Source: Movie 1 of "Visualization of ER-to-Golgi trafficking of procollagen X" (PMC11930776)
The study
The authors put a cysteine-free GFP tag on the short-chain collagen procollagen X (GFP-COL10A1) and use live-cell imaging and secretion assays in cultured human cells to study how it travels between the endoplasmic reticulum (ER) and the Golgi apparatus, and which proteins this needs.

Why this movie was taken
It is part of the basic description of procollagen X transport. HT-1080 human sarcoma cells transiently express GFP-COL10A1 (green) and PDI-mCherry (red), an ER marker. Ascorbate was added to induce transport, and imaging was at about 40 min after addition. The Golgi region was photo-bleached before the time-lapse; no Golgi marker is present. Single-colour-merge view from a confocal microscope at 37°C, one frame every 1.5 s; the printed clock runs from 0.0 to 6.0 s, with 0.0 s being when the tracked structure was first identified. The white arrow marks the GFP-COL10A1-containing structure the authors followed. Scale bar 2 µm.

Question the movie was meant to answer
How does the arrowed GFP-COL10A1 structure behave over these seconds, does it change position, and does it carry the ER marker?

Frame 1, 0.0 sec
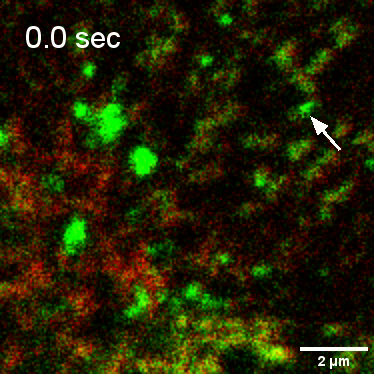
These HT-1080 cells are making procollagen X, a short-chain collagen whose three chains assemble and fold into a triple helix inside the ER. Ascorbate supports the prolyl hydroxylases that stabilise that helix, so adding it releases folded cargo for export. From other work, cargo leaves at ER exit sites through COPII-dependent carriers and passes to the Golgi, while PDI, a folding enzyme that is also a subunit of collagen prolyl 4-hydroxylase (PMC9676403), is largely kept in the ER. A structure rich in GFP-COL10A1 but poor in PDI-mCherry is therefore a candidate for cargo sorted away from the ER. Bleaching the Golgi region helps to separate carriers arriving from the ER from those leaving the Golgi (PMC10511052).

About 40 min after ascorbate, procollagen is unevenly spread. Peripheral ER strands around the arrowed structure carry both procollagen and PDI, whereas a large PDI-rich part of the ER on the far side of the field holds little procollagen signal. That zone probably includes the bleached Golgi region, though locally cargo-poor ER would look the same. Compact puncta and a few bodies about 1 µm across hold concentrated procollagen with little visible PDI. The bodies are too bright for freshly bleached Golgi; they could be refilled or unbleached Golgi elements, exit-site accumulations or other stores. The arrowed structure, roughly 0.5 µm long, lies at the end of an ER strand, yet its PDI signal is no higher than its immediate surroundings. Whether it is a free carrier or a fixed exit site depends on its motion.

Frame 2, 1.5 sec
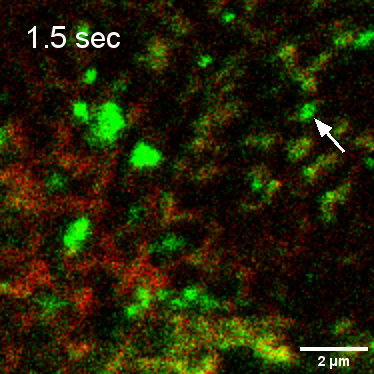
The arrowed procollagen structure barely travels in these 1.5 s. Its centre shifts only about 0.1 µm beside the same ER strand, while its outline goes from elongated to rounder. A small punctum near the large bodies moves about 0.2 µm, so this step fits local jiggling or a tethered structure and is not yet evidence of motor-driven transport. It remains procollagen-rich with no clear PDI, as expected for cargo separated from ER folding enzymes, but an exit site still attached to the ER would look similar.

Other procollagen is less settled: an elongated, PDI-poor structure appears at the field edge, beyond the ER strands above the arrowed one, and two small puncta in the lower middle of the field are lost. These probably moved laterally or through the thin optical section. The large bodies change outline but hold position, suggesting bigger, anchored compartments rather than travelling carriers.

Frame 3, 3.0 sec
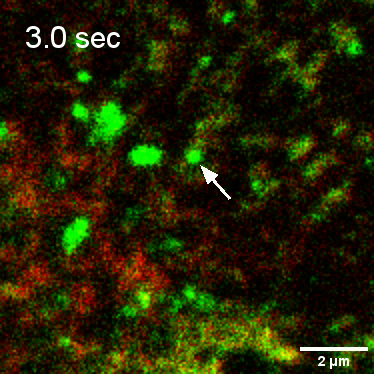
A procollagen carrier now appears to make a long, fast run. The place beside the ER strand is empty, and the arrowed body lies about 3.6 µm away, roughly 1.4 µm centre to centre from the nearest large procollagen body. If it is the same structure, it averages about 2.4 µm/s after near standstill, and a tethered exit site is no longer a good reading. Neighbouring ER strands and large bodies largely hold position, which rules out drift of the whole cell. The speed lies within the 0.2–3.1 µm/s measured for another secretory cargo on its way from ER to Golgi (PMC4021352), so directed movement along a microtubule is probable. Dynein typically carries such cargo toward the Golgi, but neither motor nor tracks are labelled. The path between frames is unseen, so a different punctum entering the focal plane remains possible.

The carrier stays compact and procollagen-rich, with no PDI above its surroundings, though it now touches the end of another PDI-containing strand. This favours cargo separated from the ER over a moving piece of ER. Whether the large body is its Golgi destination is unproven; a gap still separates them.

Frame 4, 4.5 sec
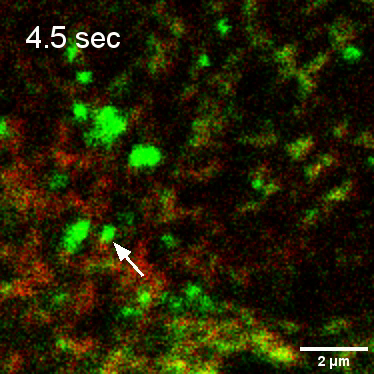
The procollagen carrier keeps running, covering another 3.4 µm or so in 1.5 s (about 2.3 µm/s, close to the previous step) and turning only about 20° from its earlier course. Two successive long steps at similar speed and in nearly the same direction are hard to explain by diffusion and strengthen the case for motor-driven transport, probably along microtubules, although the path between frames is still unseen.

This run takes it out of the peripheral region, where ER strands carry much procollagen, and into the zone where ER is rich in PDI but poor in procollagen signal. If that zone is the bleached Golgi region, the carrier is heading inward, as expected of ER-to-Golgi cargo; no Golgi marker confirms it. It leaves the ER strand it was touching, and that strand does not follow, so the contact was brief or just an overlap. The carrier remains compact and procollagen-rich; the slight PDI overlap at its lower edge is probably ER lying beneath it.

It has also passed the large procollagen body it was nearest to, so that body was not its stopping point. It now sits about 1 µm, centre to centre, from a different large body, with a narrow gap between them and no visible fusion. The large bodies stay nearly fixed, as expected of anchored compartments.

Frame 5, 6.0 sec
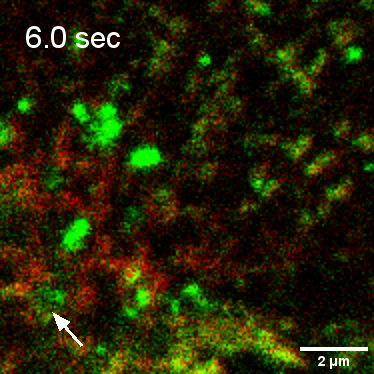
The procollagen carrier leaves its place beside the large body without visibly docking. Its previous position is empty, and the body keeps nearly the same outline. A small delivery could still be hidden, because the body's GFP is already very strong.

The arrow now follows the carrier to a faint procollagen patch among PDI-containing ER strands. If this is the same carrier, it has travelled about 2.6 µm (roughly 1.8 µm/s) on almost the same heading, in keeping with continued motor-driven transport. The link is weaker than before: a dim spot already lay at the patch's edge, and the compact, strong signal is gone. The patch does brighten locally in this interval, but by no more than about a quarter of the carrier's signal. The carrier has probably moved partly out of the thin optical section; partial arrival or dispersal is possible but not shown. The patch has no PDI above its surroundings, though so dim a signal cannot settle whether the carrier holds any.

Two compact puncta appear at the same time and are rival identities. One lies about 1.5 µm from the carrier's last place, over PDI-rich ER whose PDI signal was already there; the other is about 4.5 µm away, beside the large cluster. Each carries over half the carrier's signal, but reaching either would need a sharp turn of roughly 80–100°. A nearby dim procollagen patch also vanishes, while the large bodies stay put.

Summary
HT-1080 cells fold procollagen X in the ER, and ascorbate supports the hydroxylation that stabilises its helix. From other work, folded cargo leaves at ER exit sites for the Golgi while PDI, itself a subunit of collagen prolyl 4-hydroxylase (PMC9676403), is largely kept behind. About 40 min after ascorbate, procollagen occupies peripheral PDI-containing ER strands, compact PDI-poor puncta and larger, nearly fixed bodies. Another large stretch of PDI-rich ER holds little procollagen signal and probably includes the bleached Golgi region.

From 0.0 to 1.5 s the arrowed structure, about 0.5 µm long, only jiggles beside an ER strand, shifting about 0.1 µm. By 3.0 s it lies 3.6 µm away, and by 4.5 s another 3.4 µm on, at roughly 2.3–2.4 µm/s and on nearly the same course, now inside the procollagen-poor zone. Surrounding ER and large bodies largely stay put, so the cell has not drifted; motor-driven transport along microtubules is probable, though neither is labelled. The speed fits the 0.2–3.1 µm/s reported for another ER-to-Golgi cargo (PMC4021352). The carrier passes one large body and pauses at none for a full frame interval. At 6.0 s the arrow marks a dim procollagen patch about 2.6 µm further on. A patch was there earlier and brightens only modestly, so the carrier's arrival is uncertain.

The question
The movie answers this partly. The arrowed GFP-COL10A1 structure changes position: it is nearly still at 0.0–1.5 s, then takes two long steps, seen at 3.0 and 4.5 s. These frames make directed transport likely, although 1.5 s gaps leave the path unseen and allow a mix-up with another punctum. The last position, at 6.0 s, keeps the heading but is weakly supported, because two compact puncta appear elsewhere in that frame.

From 0.0 to 4.5 s the structure carries no PDI-mCherry above its immediate surroundings, although ER strands are clearly detected; slight overlap fits neighbouring ER, and a trace of PDI cannot be excluded. At 6.0 s its PDI content cannot be judged. Without a Golgi marker, neither destination nor delivery is shown.

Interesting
1. Carriers may switch between pausing and running. The arrowed structure starts abruptly after 1.5 s, perhaps on release from an exit site or on motor engagement. The study's companion movie with ERGIC53 shows a similar small-step start before runs of about 2 µm/s. The change is clear if identity holds (moderate confidence); its cause is a guess. Faster imaging with SEC31 and microtubule markers, plus nocodazole or dynein inhibition, would test it.

2. A second PDI-poor structure behaves oppositely. It appears elongated at the field edge at 1.5 s, is compact by 3.0 s, and nearly stationary beside an ER patch at 4.5–6.0 s. It could be stretched while moving and then tethered (moderate for arrest, low for tethering). Volume imaging with exit-site and tether markers would help.

3. The carrier may be ending its run in bleached Golgi. It enters the zone of procollagen-poor ER, and the final patch brightens by at most about a quarter of the carrier's signal. In the companion movie with Golgi-BFP, a carrier also slows and fades at the Golgi. But the patch is already visible at 1.5 s and varies before the carrier could arrive, and another dim patch comes and goes (low confidence). The bright bodies, about 1 µm across, exceed the 300–500 nm carriers measured for procollagen IV (PMC10511052) and do not look freshly bleached, so they may be other stores. A far-red Golgi marker and post-bleach recovery measurements would decide.

